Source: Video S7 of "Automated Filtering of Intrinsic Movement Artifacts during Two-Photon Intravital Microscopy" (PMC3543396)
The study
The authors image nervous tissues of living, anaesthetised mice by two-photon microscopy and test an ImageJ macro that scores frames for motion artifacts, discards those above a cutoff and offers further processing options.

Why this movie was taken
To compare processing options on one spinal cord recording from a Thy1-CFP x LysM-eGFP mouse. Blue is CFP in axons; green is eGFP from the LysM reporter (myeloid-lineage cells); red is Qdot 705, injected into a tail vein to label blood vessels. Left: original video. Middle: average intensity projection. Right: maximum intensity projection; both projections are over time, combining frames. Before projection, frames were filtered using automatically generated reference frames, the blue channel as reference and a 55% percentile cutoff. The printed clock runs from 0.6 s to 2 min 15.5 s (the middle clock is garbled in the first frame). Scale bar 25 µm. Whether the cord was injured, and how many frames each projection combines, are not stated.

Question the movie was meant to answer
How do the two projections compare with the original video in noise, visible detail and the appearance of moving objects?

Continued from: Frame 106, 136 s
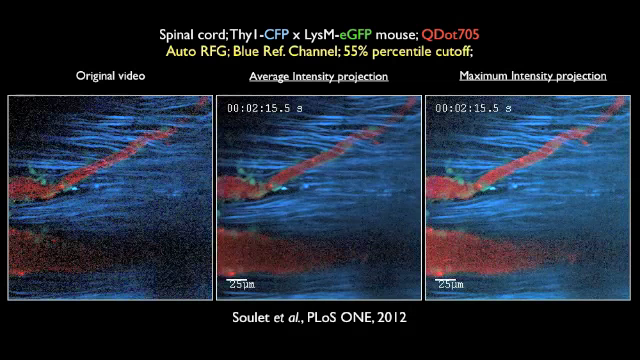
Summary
In this living spinal cord, a subset of CFP-filled axons runs in parallel tracts, a narrow and a wide vessel carry Qdot-labelled plasma, and LysM cells gather on or beside the vessel walls. The CFP beads and rounded LysM cells beside the narrow vessel's bend hold nearly the same places from 1 to 136 s, as expected of settled or slowly crawling cells.

The cord itself moves abruptly. Each jolt displaces one band of scan lines, about half a scan at most, so what changes depends on when it falls: the narrow vessel and its axons vanish and a branched LysM cell appears (48, 64, 78, 84, 91 and 97 s), or the wide vessel fills with bright Qdot (12, 55, 80, 103 and 116 s), or both (120 s). The usual view returns within a frame or two, and from 84 to 116 s the jolts recur about every 6 s. Tissue motion, probably breathing, explains this better than altered flow or axon loss. A slow drift in depth underlies it: flank LysM cells fade and new axons come into view.

LysM cells that appear in the narrow vessel's lumen for a single frame, at 21, 65, 76, 87, 93 and 107 s, are probably leukocytes carried in blood.

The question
The movie answers most of this. For noise and detail, at 64, 98 and 136 s the average roughly halves the grain of the original, while the maximum strengthens faint axons and the wide vessel's far end but about doubles the background. Neither carries the jolts. Filtering probably removes them: in the paper's Video S6, a maximum projection without filtering keeps ghosts of the moving vessel that the filtered one lacks.

Fast cells become sharp spots or short streaks in the maximum (clock times 5.1, 14.3, 36.6 and 56.6 s, and 1 min 17.2 s, 1 min 40.0 s and 1 min 55.5 s) and weaker ones in the average, often a third to a half as strong. The brightest lumen cell, at 87 s, reached neither. No cell visibly crawled, so blur or trails of migrating cells were not tested.

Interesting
1. The branched LysM cell seen in jolts from 48 to 120 s is probably the cell stretched along the narrow vessel's flank at 1 s: body and arms match, 5-12 µm apart. Moderate to high confidence. Its type is open. Resident perivascular macrophages were LysM-eGFP-negative in one study of mouse cord (PMC5865173), so a monocyte is a fair guess. A gated z-stack with Ly6C and CD206 staining would test this.

2. LysM signal along the narrow vessel's flanks weakens from 1 to 136 s, yet the same flank cell is bright again in the 120 s jolt. Depth drift is therefore likelier than cells leaving or bleaching; moderate confidence. Depth-corrected stacks would confirm it.

3. CFP beads persist beside LysM cells at the bend, and more beads appear beside the branched cell in jolts. They could be axonal swellings or severed ends attracting myeloid cells; low confidence, since neither injury nor attraction was seen. Tracing axons in three dimensions, staining for APP and imaging before and after a small laser lesion would test it.

